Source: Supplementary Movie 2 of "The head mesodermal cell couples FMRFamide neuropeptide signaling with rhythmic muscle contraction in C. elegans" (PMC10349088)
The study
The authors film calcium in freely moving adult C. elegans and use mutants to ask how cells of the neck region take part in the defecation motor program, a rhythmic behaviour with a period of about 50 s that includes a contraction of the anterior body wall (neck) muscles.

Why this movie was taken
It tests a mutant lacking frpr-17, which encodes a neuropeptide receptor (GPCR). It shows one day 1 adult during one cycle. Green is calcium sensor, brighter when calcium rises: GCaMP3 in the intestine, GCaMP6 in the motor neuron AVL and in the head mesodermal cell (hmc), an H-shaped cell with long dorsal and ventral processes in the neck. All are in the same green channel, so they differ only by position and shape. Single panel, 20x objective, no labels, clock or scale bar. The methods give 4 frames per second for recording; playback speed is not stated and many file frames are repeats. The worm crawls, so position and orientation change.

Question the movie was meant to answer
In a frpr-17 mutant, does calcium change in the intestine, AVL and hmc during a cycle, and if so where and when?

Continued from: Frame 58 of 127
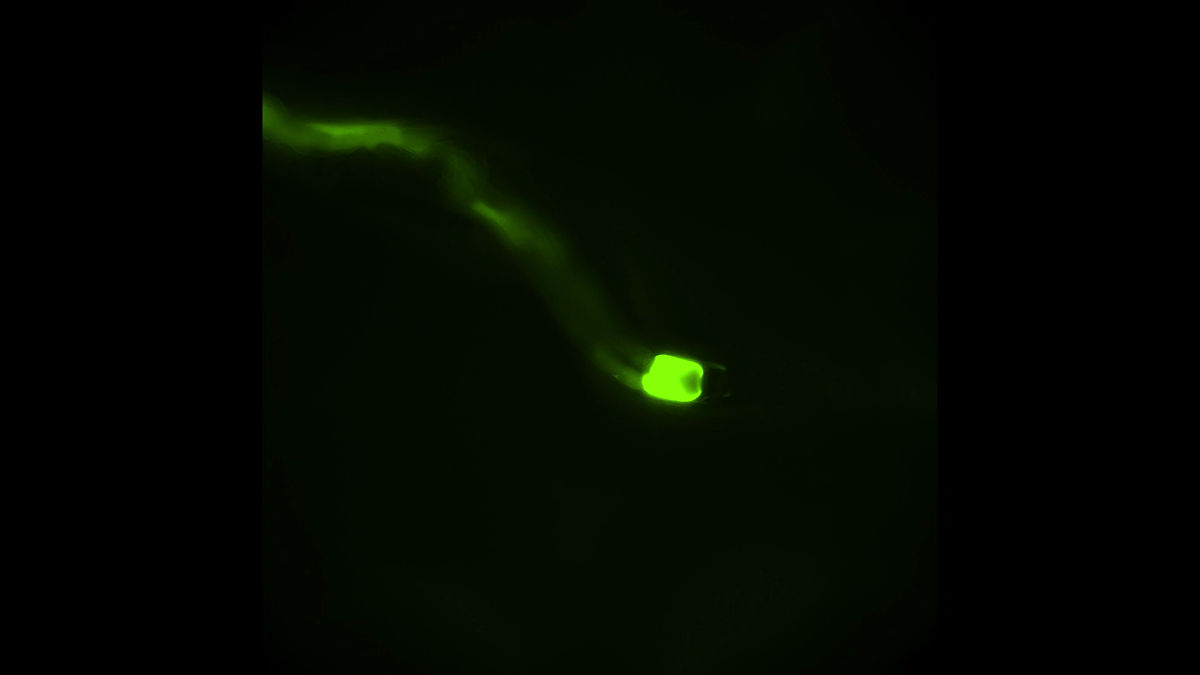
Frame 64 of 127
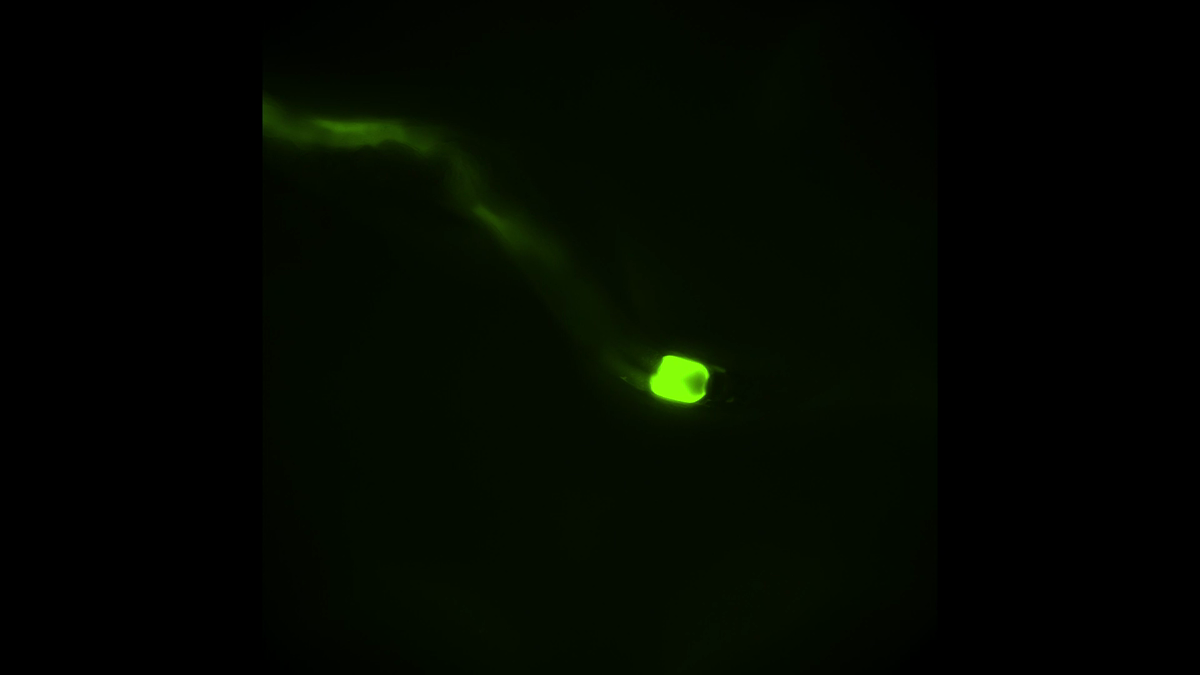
The intestine recovers quickly from its calcium wave. GCaMP nearly returns to its starting level just behind the first ring, the midbody loses about half of its remaining signal, and the rearmost visible gut also drops by about a third. Clearance by pumps probably sets this pace, and it is again furthest advanced next to the ring. The ring still saturates, so its own recovery could be hidden; its lasting brightness alone does not show that it recovers last.

The ring advances slightly, mostly late in the interval, while the tip of the elongated spot barely moves, so their gap narrows. This small one-sided change could be a weak neck shortening, but rolling or the ring pressing forward on the pharynx fits as well. The pocket at the ring's front opens and partly closes again, probably as the valve region shifts or tilts.

The threads and the spots around the ring remain faint, with no H-shaped hmc flash or identifiable AVL response. At four recorded images per second only about 2.5 s separate this moment from the clear intestinal rise, while AVL usually spikes about 3 s after the wave (PMC9120479). Their silence is therefore still compatible with normal timing and does not yet show that hmc activation is lost.

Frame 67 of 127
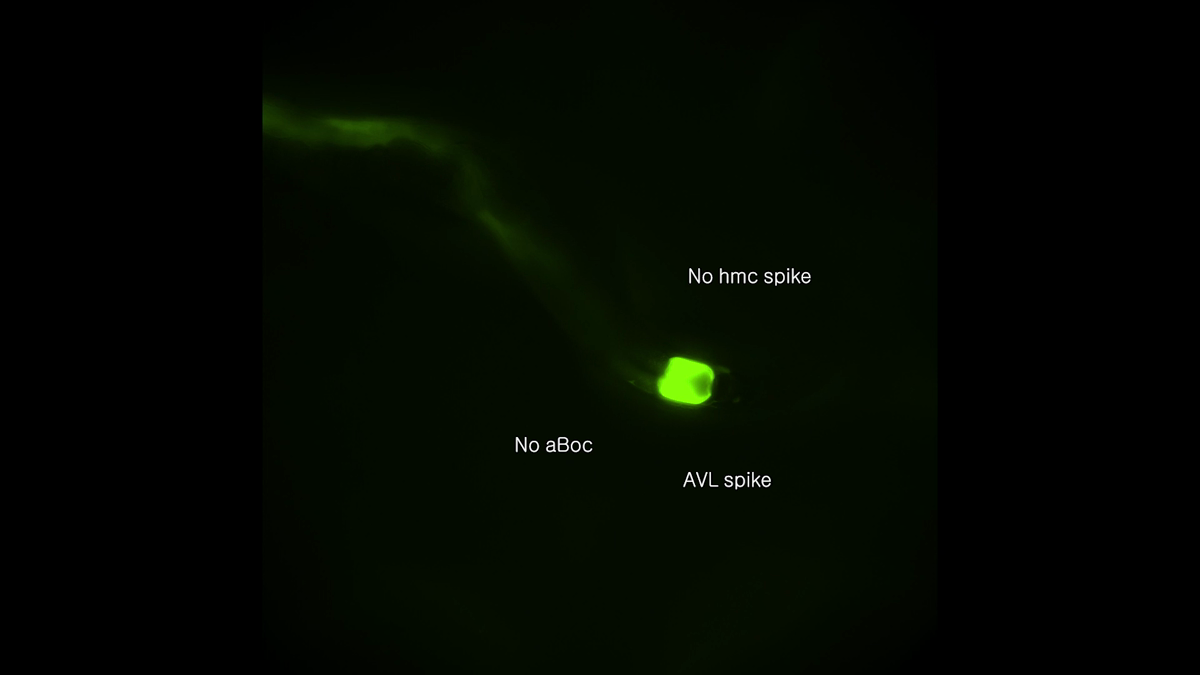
The gut's calcium signal is running down, but AVL and hmc still look silent. The authors mark "AVL spike", "No hmc spike" and "No aBoc" (no neck contraction) here. The spot ahead of the ring that is probably AVL's cell body is as dim as it was before the wave, and the threads beside the ring stay faint. The label probably announces a spike about to come. In the authors' wild-type film too, the labels appear about two recorded images before hmc and AVL's axon visibly light up. hmc's failure therefore cannot be judged yet: no H-shaped outline shows, but its expected moment may not have arrived.

If AVL does fire and hmc does not, FRPR-17 would be needed between them, perhaps because hmc uses it to sense a peptide from AVL. Without hmc activity, gap junctions would carry no excitation to the neck muscles.

The visible front of the body moves headward together. The ring and the spots ahead draw together only slightly, which crawling or rolling can explain, so the weak shortening I raised earlier is probably not a neck contraction. The midbody and rearmost visible gut dim in one of their larger single steps, while the ring stays largely saturated.

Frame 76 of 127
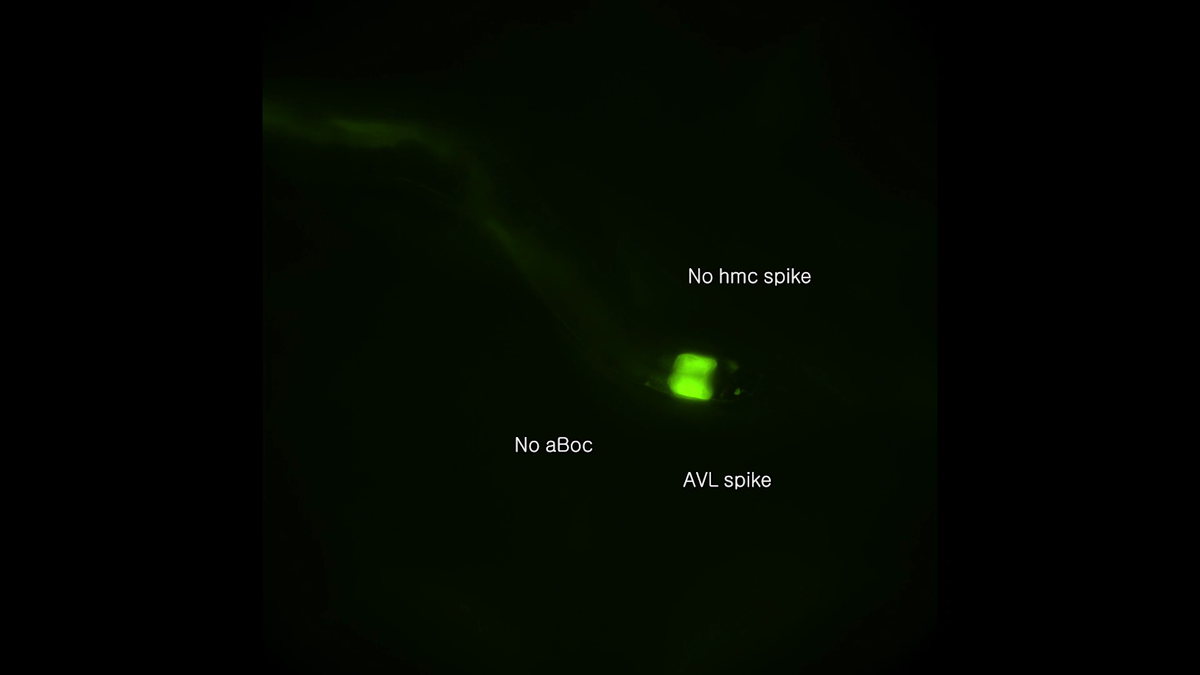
AVL fires without FRPR-17. The small spot ahead of the first ring, probably AVL's cell body, begins to brighten and then jumps within about half a second to roughly four times its resting contrast. A fine thread lights up with it and can be followed tailward along the body edge, as expected of AVL's axon in the ventral cord. Refocusing cannot explain this, since the spots on the dorsal side and behind the ring brighten far less. The jump comes about 3.5 s after the clear intestinal rise, if each fresh image is one quarter-second recording. That agrees with the usual 3 s lag (PMC9120479) and means the gut-to-AVL step works.

hmc does not follow. Its cell body lies dorsally above the rear of the pharynx (PMC12377808), where the elongated spot sits. That spot is no brighter than before the wave, and no H-shaped outline fills in. In the authors' wild-type film the same place flashes to saturation as AVL's axon lights up, so the block lies between AVL and hmc.

The midbody and rearmost visible gut return to their starting level. GCaMP in the ring falls below saturation, one cell staying brighter than its partner, and the cleft reappears. The ventral side of the neck shortens by about a tenth while the dorsal side does not, and the ring makes no tailward jerk, so this looks like bending or rolling.

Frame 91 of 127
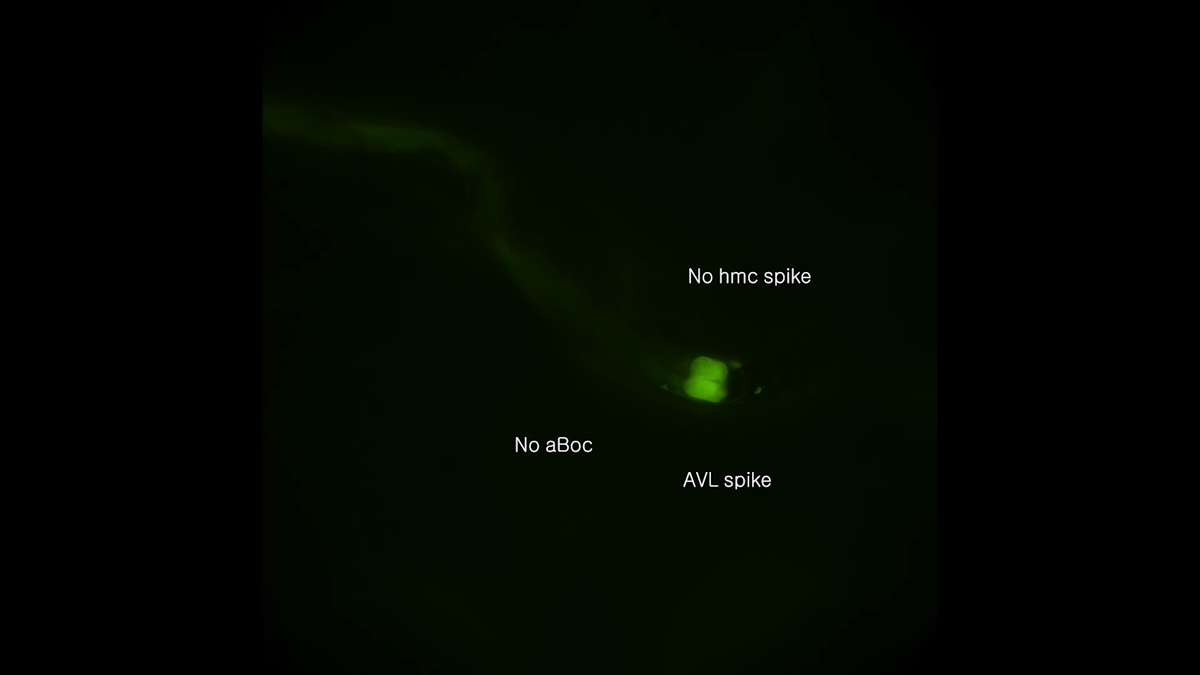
AVL's calcium spike outlasts its sudden start, then decays. The probable AVL cell body holds its peak for about half the interval, then dims steadily, losing about two fifths of its gain, and its thread becomes harder to follow. Defocus is unlikely to explain this, because the hmc candidate on the dorsal side and the spot behind the ring keep their brightness. The hmc still shows no flash although AVL has fired, so it misses this cycle.

The first intestinal ring falls steadily, the brighter cell fading to match its partner, and passes below the level it had before the wave. Its early glow therefore probably included raised calcium as well as strong sensor expression, unless tilt or bleaching lowers it now. Pumps returning calcium to the endoplasmic reticulum probably drive this gradual fall. The midbody and rearmost gut are already level.

The neck changes shape one side at a time. The ventral side shortens further, to about a quarter below its length when AVL fired, then springs back as the dorsal side shortens in turn. A contraction of the whole neck should draw both sides in together and pull the ring tailward, but the ring swings sideways and then forward. A head swing or roll fits better and agrees with the authors' "No aBoc" label, though a weak partial contraction cannot be excluded.

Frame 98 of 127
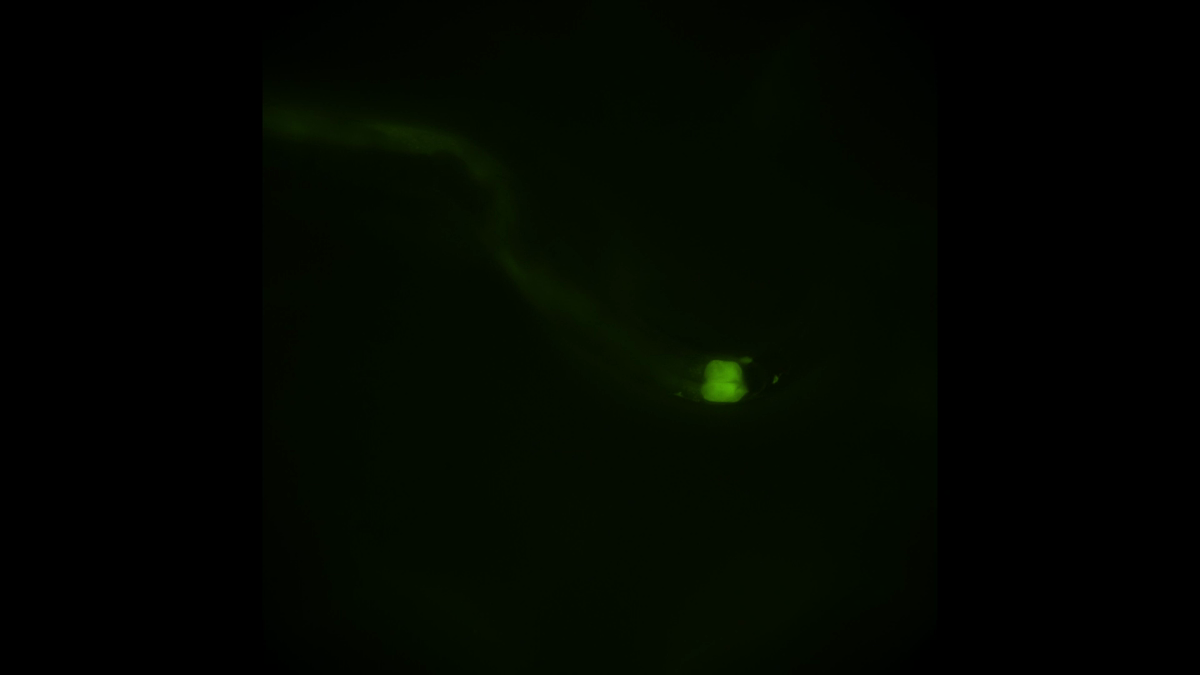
The first intestinal ring nears the end of its calcium recovery: GCaMP falls a little further and the two cells are now almost equally bright. The fall is small and gradual, as expected when pumps clear the last excess calcium, and it leaves the ring almost a third dimmer than before the wave. The gut behind the ring barely changes and has already reset to its starting level.

The worm resumes creeping forward. The midbody and ring advance by similar amounts, while the probable AVL cell body and possible hmc body turn together around the ring. AVL keeps its distance from the ring, so the neck steers rather than shortens.

The authors' response labels disappear, suggesting that their scored window has closed. AVL's cell body dims only slightly more and stays clearly brighter than at rest, while its thread is faint. The possible hmc body becomes only more compact and distinct, probably from rolling or focus. Without an H-shaped flash, this cycle's hmc response seems missed, not merely delayed.

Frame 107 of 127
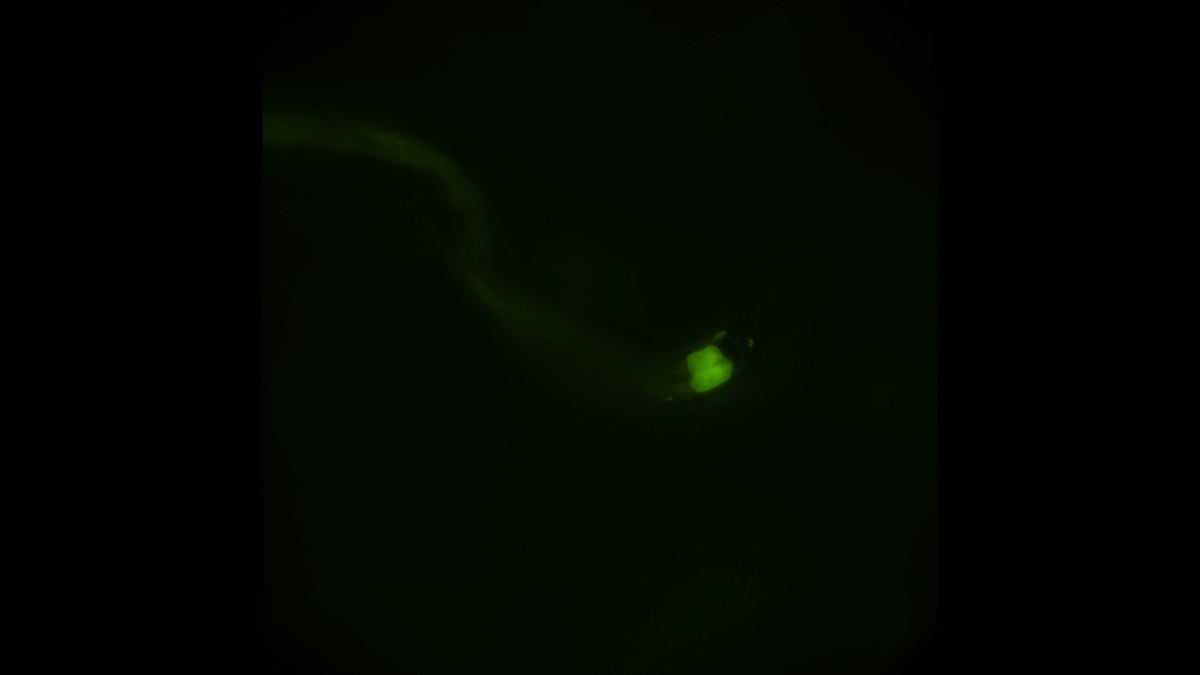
The worm goes back to exploring while its gut clock stays quiet. The front of the body creeps forward at first, then reverses: midbody and first ring slide tailward together while the head swings toward the side with the possible hmc body. If the thread on the opposite side is AVL's ventral axon, this is a dorsal bend. Backward crawling by the body-wall muscles is likely, though stage movement could add to the slide.

The possible hmc body looks longer and lies slightly farther from the ring, whereas the probable AVL body comes slightly closer. Opposite shifts fit bending or rolling; a neck contraction should draw both in. Neither cell clearly brightens and no H-shaped outline fills in, so no late hmc response follows.

The first ring has nearly levelled off, its oblique cleft and corners probably reflecting twisting, not calcium. The dim gut behind it is steady, and no new wave has begun in the visible part.

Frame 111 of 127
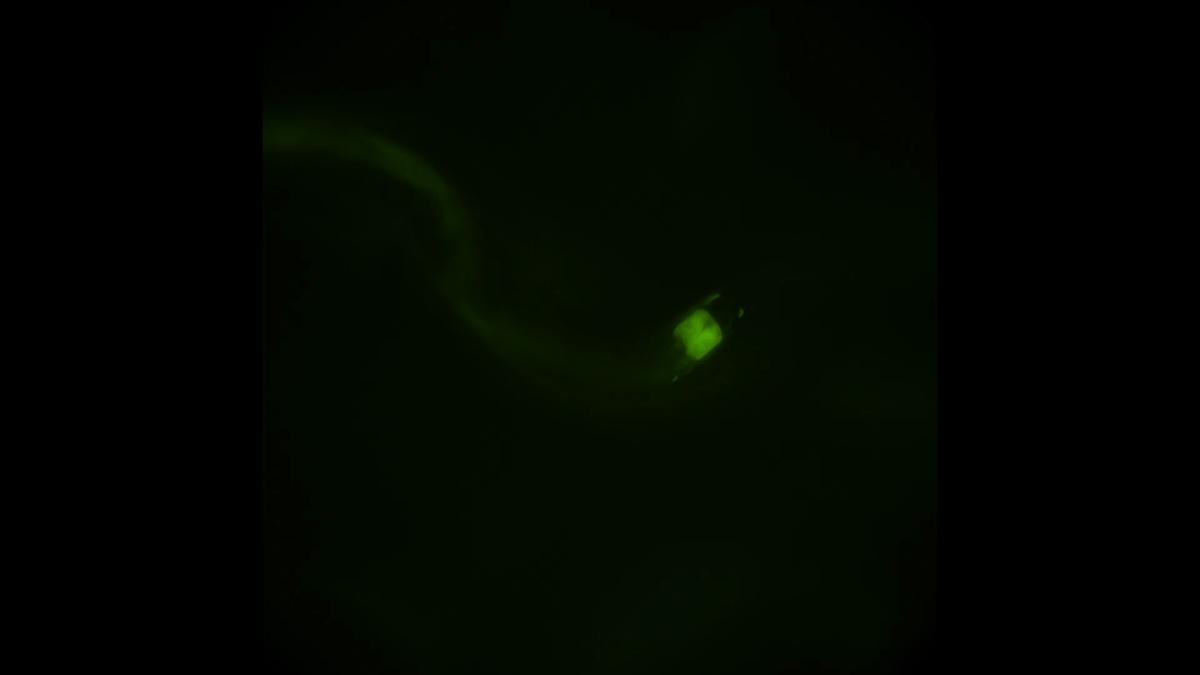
The worm deepens its dorsal bend while its gut clock remains quiet. The first ring swings toward the side with the possible hmc body while the midbody keeps sliding tailward, so the body just behind the ring comes to line up with the head, which had already turned. Body-wall muscles shortening more on that side, together with continued backing, probably explain this.

The probable AVL cell body keeps its distance from the ring, and the possible hmc body moves very slightly farther away. The neck is therefore turning as a unit, not contracting. As the tissue rolls, the possible hmc body looks thinner and longer and the ring's rear cleft deepens, but neither hmc nor AVL clearly brightens. The H-shaped outline is still absent.

GCaMP in the ring is level or marginally dimmer, and the gut behind it is steady. Calcium is probably back near baseline, with no new wave in view to trigger hmc again.

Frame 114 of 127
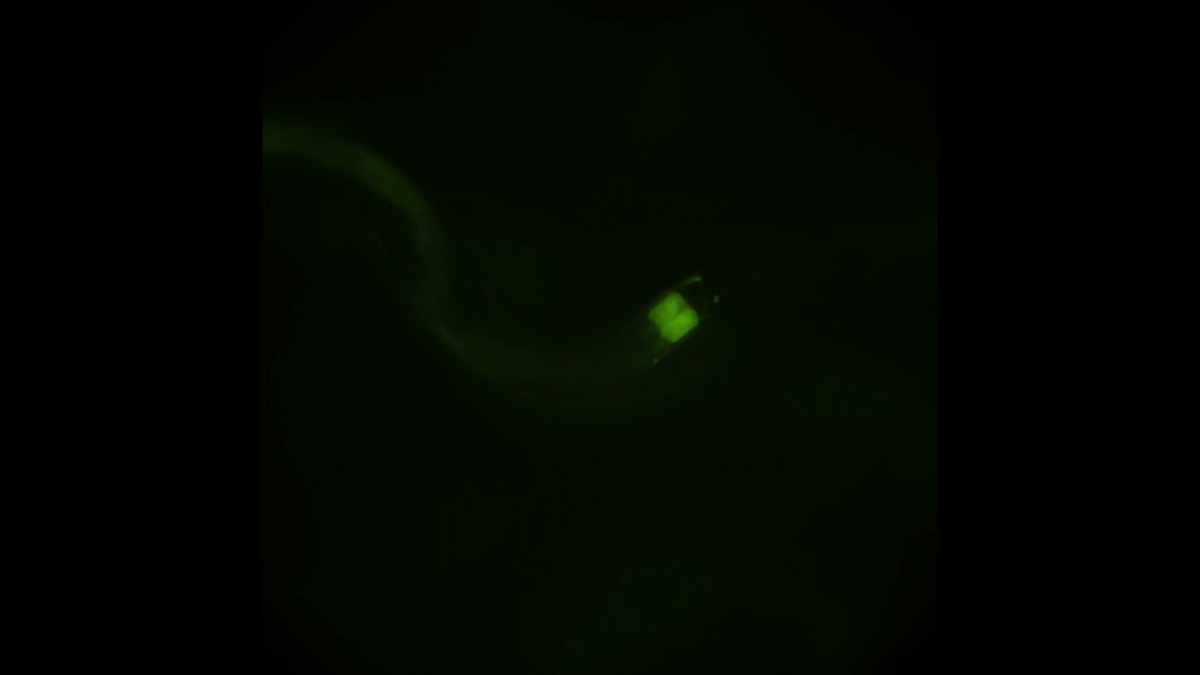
The worm stays in its interval between defecation cycles, with no new calcium wave in view. The first intestinal ring holds about the same brightness and the dim gut behind it is steady.

Nearly all the motion comes in one step: ring, neck cells and midbody bends shift together, while the front also swings further dorsally. A worm backing without slipping would run through bends that stay put, but here the bends move too. Slippage or stage movement therefore explains part of this step, and weakens the case I made for active backing.

The probable AVL cell body looks rounder and no brighter, keeping its distance from the ring. The possible hmc process lengthens and curves, and a faint thread runs from its tip across the neck toward the AVL side. This could be part of hmc's outline or a neuronal process turned into focus. It stays at resting dimness, so it is not a late hmc spike, and the neck does not shorten.

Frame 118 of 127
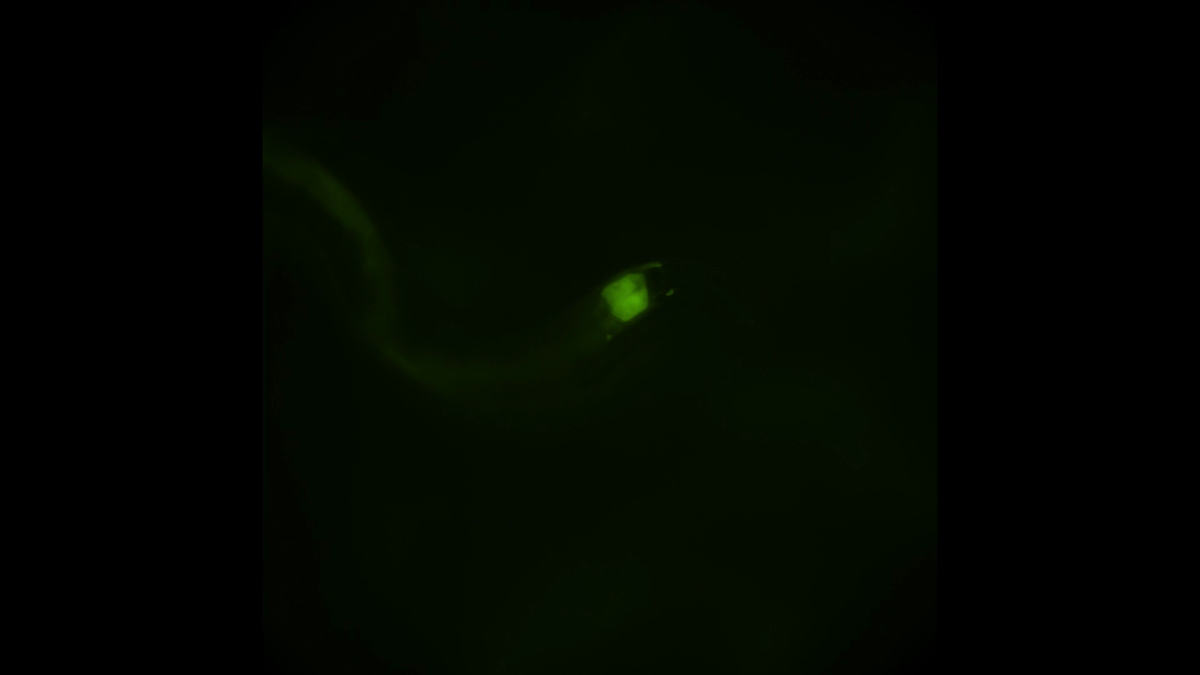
The worm stays between defecation cycles and its head now swings back ventrally, partly undoing the dorsal bend. The probable AVL body and possible hmc process turn together around the first intestinal ring and keep nearly the same distance from it, so body-wall muscles are steering the neck, not contracting it. The visible body also shifts tailward fairly steadily, but the midbody bends again move with the tissue, so slippage or stage movement still accounts for part of this.

GCaMP in the ring stays about level and the dim gut behind it shows no new wave. The ring's rear cleft becomes shallower while a darker crease deepens at its front, probably because the two cells twist against the pharynx. AVL flattens, and the hmc candidate lies closer along the ring while the thread across the neck fades. Neither brightens; the thread's loss as the tissue turns suggests that its earlier appearance was mostly a matter of focus, not activity.

